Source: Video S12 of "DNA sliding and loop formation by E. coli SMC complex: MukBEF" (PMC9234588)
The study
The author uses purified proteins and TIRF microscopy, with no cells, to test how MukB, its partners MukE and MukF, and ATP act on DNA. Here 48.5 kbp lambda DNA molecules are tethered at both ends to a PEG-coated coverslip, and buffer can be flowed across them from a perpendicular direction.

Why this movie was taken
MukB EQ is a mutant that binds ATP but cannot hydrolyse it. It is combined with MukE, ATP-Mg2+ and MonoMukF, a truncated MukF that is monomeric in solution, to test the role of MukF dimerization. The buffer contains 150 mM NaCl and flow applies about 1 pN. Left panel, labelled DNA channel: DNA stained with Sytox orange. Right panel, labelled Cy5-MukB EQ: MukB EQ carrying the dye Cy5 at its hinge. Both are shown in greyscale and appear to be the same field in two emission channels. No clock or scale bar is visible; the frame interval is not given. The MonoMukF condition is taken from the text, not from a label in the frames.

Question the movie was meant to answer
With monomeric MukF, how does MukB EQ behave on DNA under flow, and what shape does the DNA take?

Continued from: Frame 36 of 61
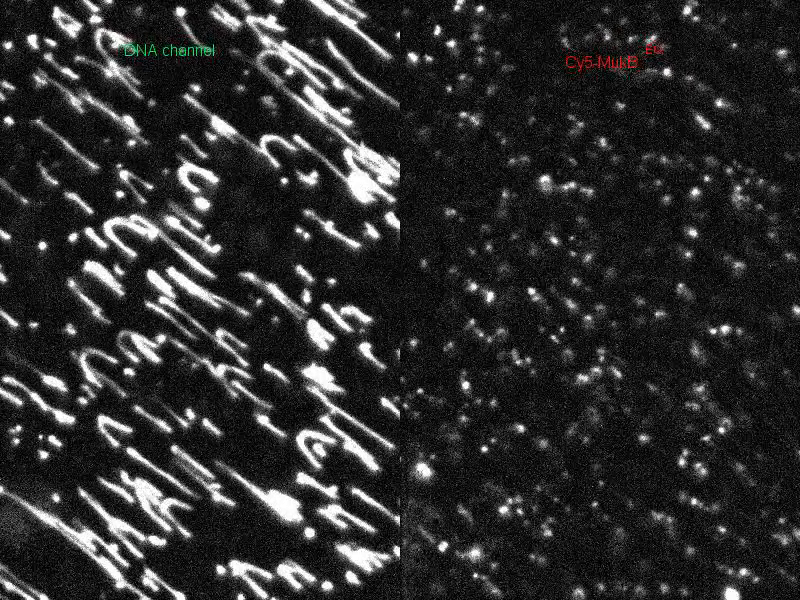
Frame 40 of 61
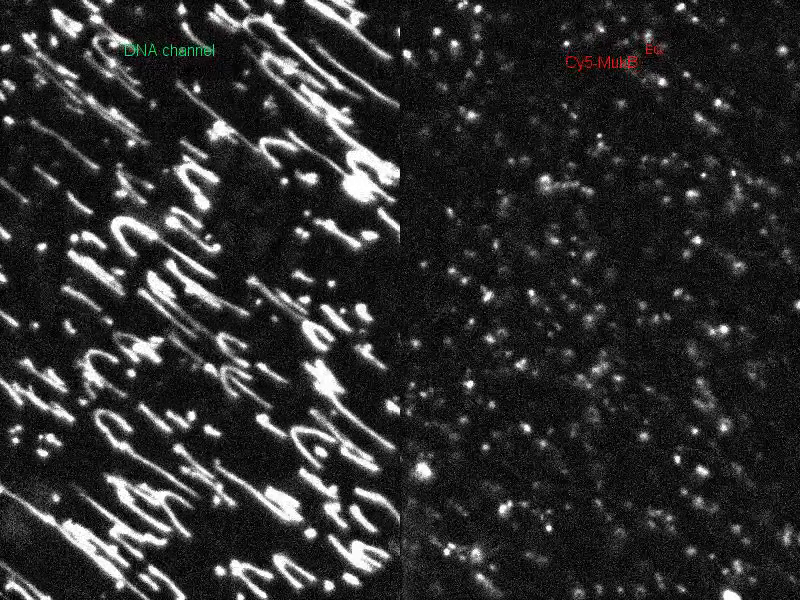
The slack DNA keeps flexing without compacting, and the lower central fork comes apart again. It first keeps its thin downstream tail as its arms shift, but at frame 39 the loop rounds into an arch and a dark gap appears between it and the tail, which remains in place as a separate strand with two visible ends. By frame 40 the tail's near end is almost touching the loop again. A neighbouring DNA anchored beside the loop tip explains this most simply. Release of a single clamp is possible, but joined arms should not leave a free strand behind, unless part of the link is out of the TIRF layer.

At lower left, the hook joins the strand below it, parts and rejoins, another recurring contact that proves no bridge. The bright mass at lower right briefly opens into a loop, so it is folded slack.

Cy5-MukB EQ still marks the tail and the loop's lower arm, but is faint in the gap when they separate. Elsewhere it stays on DNA with no build-up, and binding still has no visible effect on DNA shape.

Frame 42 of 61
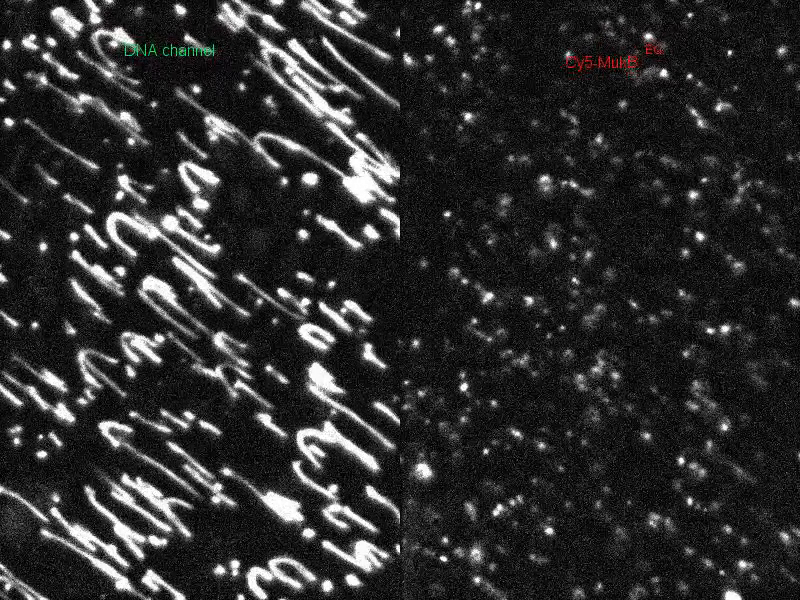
The DNA stays flexible and uncompacted, and the lower central fork shows how readily a contact can be lost and regained. The gap between its loop and thin tail closes: the tail first runs straight into the loop, then joins it through a kink while the arms spread on the other side. A slack neighbour repeatedly touching the loop would do this. A MukB EQ-held tail that briefly left the TIRF layer could also do so, but repeated partings make that less likely.

The upper fork is still best read as overlap. The bright mass downstream resolves into a long, narrow loop, and one of its arms reaches the fork, reviving the trailing-arm explanation I rejected at frame 31. At lower right, a broad loop folds into a hooked shape against its straight neighbour, again without zipping.

The short Cy5-MukB EQ row near the bright surface-stuck spot dims and partly returns as the U-shaped loop beneath it changes shape, which fits protein carried on that loop's crest; blinking could contribute. No build-up is evident.

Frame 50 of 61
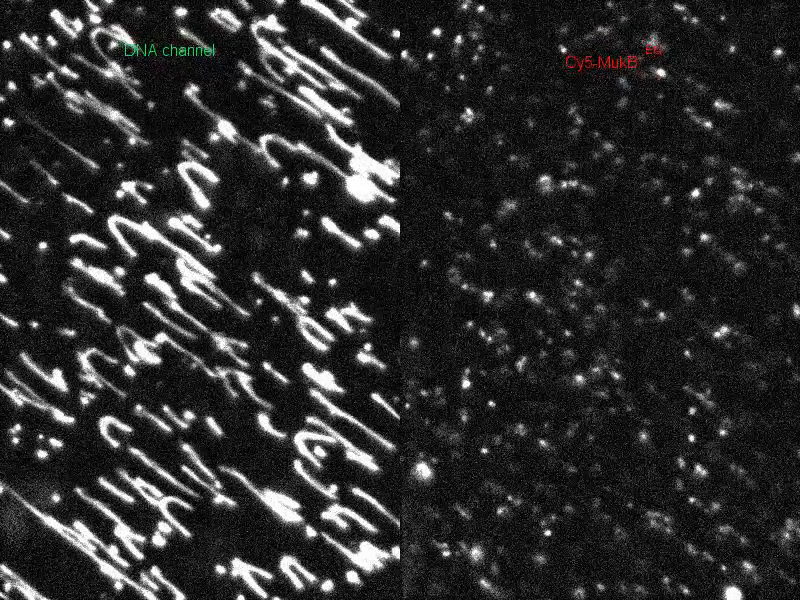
The slack DNA keeps bending and touching its neighbours without compacting, and the lower central fork looks more like contact than a MukB EQ clamp. Its thin tail bows into a curve that seems to reach the folded molecule downstream, but at frame 48 the tail ends well short of that molecule. It is therefore probably a strand of its own that touches the folded molecule at one end and the loop at the other. The fork meanwhile rounds into an arch and closes to a Y again, as neighbours held by fixed tethers would. A tail of joined DNA is not excluded.

The upper fork also regains a Y, with its stem leading toward the long loop downstream, as a trailing arm would. At lower left, the hook merges with the strand below for most of the interval, then parts. The compact mass at lower right opens briefly and refolds.

Cy5-MukB EQ remains about 80% on DNA, but its signal there has fallen by about a fifth since the start while DNA staining is steady. The puncta near the centre follow strands there, with no build-up.

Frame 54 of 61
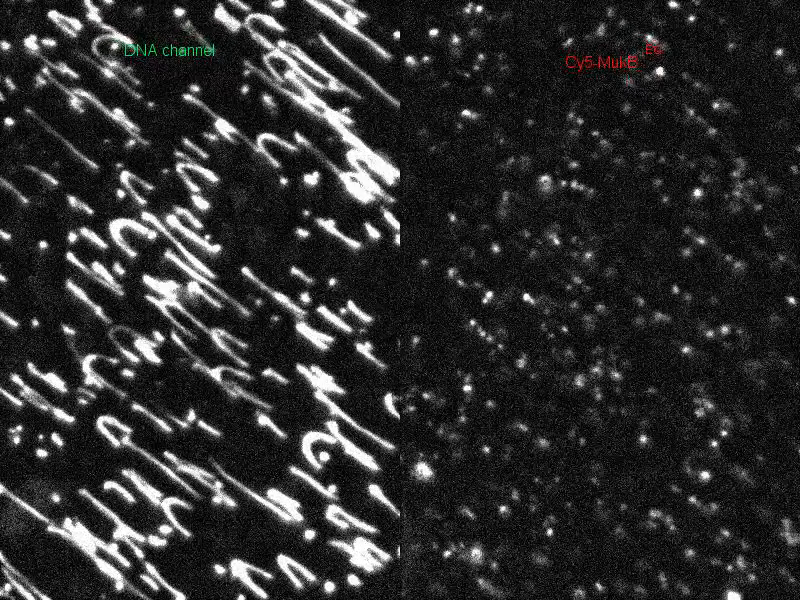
The slack DNA still slides into and out of contact with its neighbours, and another apparent single molecule now comes apart. Left of centre, a U with one very long arm resolves into a rounded hook beside a separate straight strand. Overlap had made the two look like one.

The central forks behave similarly. The upper one has a stem running straight toward the long loop downstream, blurs at frame 53, then ends as an open arch, favouring a neighbouring strand over joined DNA. The lower one rounds, splays and re-forms. Its tail approaches the folded molecule, then swings clear so that its downstream end stands alone. It is therefore unlikely to be that molecule's arm, and is better read as a separate strand touching the loop, though a MukB EQ clamp is not excluded. A Cy5-MukB EQ punctum on the loop's lower arm comes close to this contact, which keeps a local clamp possible.

At lower right, a broad loop touches its straight neighbour along one arm without the two joining for good.

Elsewhere Cy5-MukB EQ forms short rows along the DNA direction because it lies on those strands. There is no build-up, and the DNA shows no compaction.

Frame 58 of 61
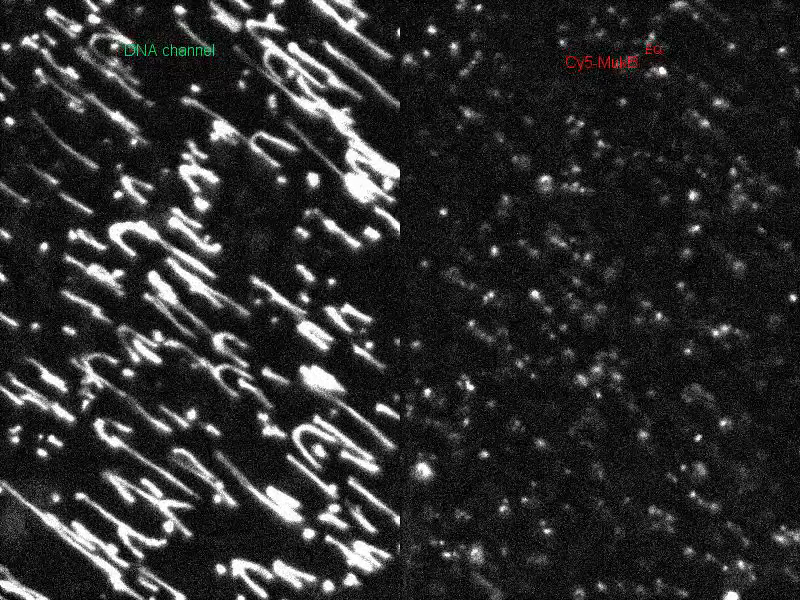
The slack DNA still opens and closes freely, and one line that could have passed for zipped arms proves to be a loop. Below the centre, a narrow bundle thins almost to a single streak, then opens into a long teardrop with a rounded downstream end. Its arms had only come close together, so MukB EQ was not joining them along their length.

The lower central fork rounds and splays with its tail still beside it. The tail bows over to the folded molecule, reaching it at one end while meeting the loop at the other. A separate strand touching both could do this, as could a flexible tail of clamped DNA. One Cy5-MukB EQ punctum marks the tail and another lies on the loop's lower arm, reaching the junction at frame 58, so a local clamp remains possible. The upper fork closes to a narrow spindle, regains a stem, then rounds into a hook, which favours recurring overlap.

Left of centre, the hook and its straight neighbour part and meet again. Cy5-MukB EQ shows no build-up, and the DNA no lasting compaction.

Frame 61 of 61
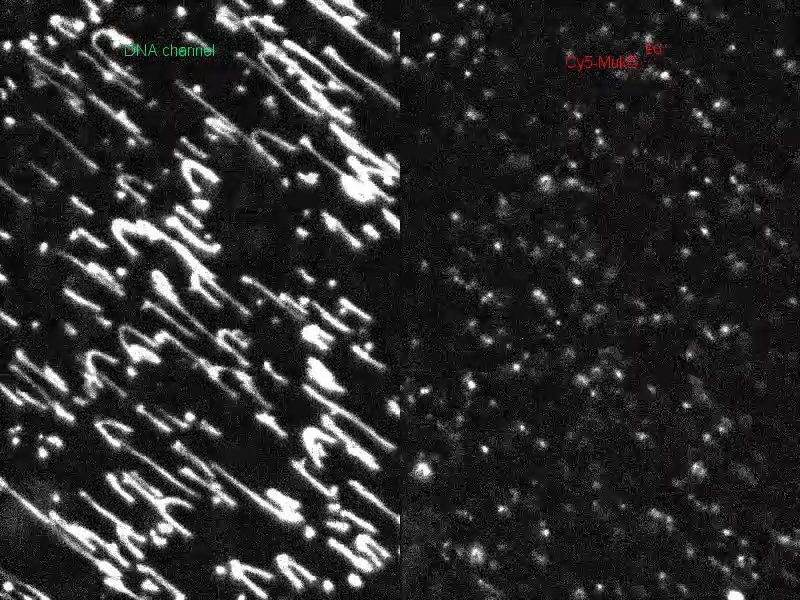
The slack DNA is still flexing and making contacts in the last frames, and the upper central fork again looks like overlap. It closes into a Y aligned with the long molecule downstream, then curls into a small hook while a strand from that molecule runs past it. The lower fork splays from a Y into a broad arch, and its tail again reaches the folded molecule. A separate strand touching both neighbours fits, although a Cy5-MukB EQ punctum at the junction means a local clamp is not excluded. The teardrop below the centre blurs and narrows again, so its opening was one phase of reversible motion. The broad loop at lower right narrows over the compact DNA it encloses.

One Y at lower left still has the stem and junction it had at the start, the only fork I could follow that never parted.

Cy5-MukB EQ is still bound: 86% of its puncta lie on DNA, though its signal there is about 30% lower than at the start. Overall, with MonoMukF, MukB EQ binds DNA in puncta, many on loop bends, and leaves most molecules as flexible U and V shapes, without evident zipping or lasting compaction. Occasional local bridges remain possible, but the missing dimeric-MukF comparison prevents assigning this to lost dimerization.

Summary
In this cell-free system, lambda DNA is held at both ends and flow pushes its slack downstream into U and V shapes. MukB EQ can bind ATP but not hydrolyse it, and monomeric MukF should prevent MukF-mediated pairing of MukB dimers. Timing can be given only in frames.

The bends are present from frame 1. Through frame 61 the DNA keeps flexing, its total visible length and area stay level, and arms that close generally reopen, as thermal motion and drag would produce. Two central forks looked like possible bridges, but both are better read as overlap. The lower one parts from its tail at frames 12, 14, 27 and 39 and meets it again each time. One Y at lower left does keep its stem and junction in every frame. Several compact masses opened into loops.

Cy5-MukB EQ is bound to this DNA. Once the offset between the panels is removed, about 80% of puncta lie on DNA throughout (chance about 28–30%), and they move with it. A minority sit off the DNA and are probably stuck to the surface. The Cy5 signal on DNA falls by about 30%, mostly after frame 22, while DNA staining is steady.

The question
MukB EQ with MonoMukF binds DNA as discrete puncta that ride on the moving molecules for many frames under flow. Several sit on the bends of open loops (a hook at lower left and a U near the top throughout, a crowded loop at frame 29), so their binding there does not close the arms. Most DNA keeps flexible U and V shapes without stable zipping or lasting compaction. Reopening at frames 7, 29 and 58 shows that many closures are transient.

The movie does not resolve sliding or exchange. Without dimeric MukF or a no-protein control here, it cannot show that lost dimerization causes the open shapes. In cells, a different, point-mutated monomeric MukF abolished MukBEF foci (PMC6765140), so binding seen here with an ATP-trapped MukB need not mean normal function.

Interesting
1. The lower-left Y never parts in 61 frames, unlike the lower central fork. MukB EQ could be clamping two segments without MukF dimerization. Against this, its stem is dimmer than either arm rather than brighter, and its clearest Cy5-MukB EQ punctum rides at the stem's free tip, not at the junction. A single-tethered neighbour is a good alternative, and confidence in a clamp is low. Sparser tethering, protein-free controls and reversing the flow would separate these.

2. Cy5-MukB EQ often marks the closed ends of loops. It may prefer or stabilise bent DNA, or slack downstream DNA may simply collect more signal because it is denser there. That several complexes sit on one loop is fairly secure; a preference for bends is only a guess. Comparing puncta along straight and bent DNA at equal dye density would test it.

3. The fall in Cy5-MukB EQ signal is about the same for fixed off-DNA spots (about one third) as for DNA (about one quarter to 30%), while the fraction on DNA does not drop. Bleaching therefore explains it better than protein leaving the DNA; confidence is moderate. Varying laser exposure and washing out free protein would distinguish them.

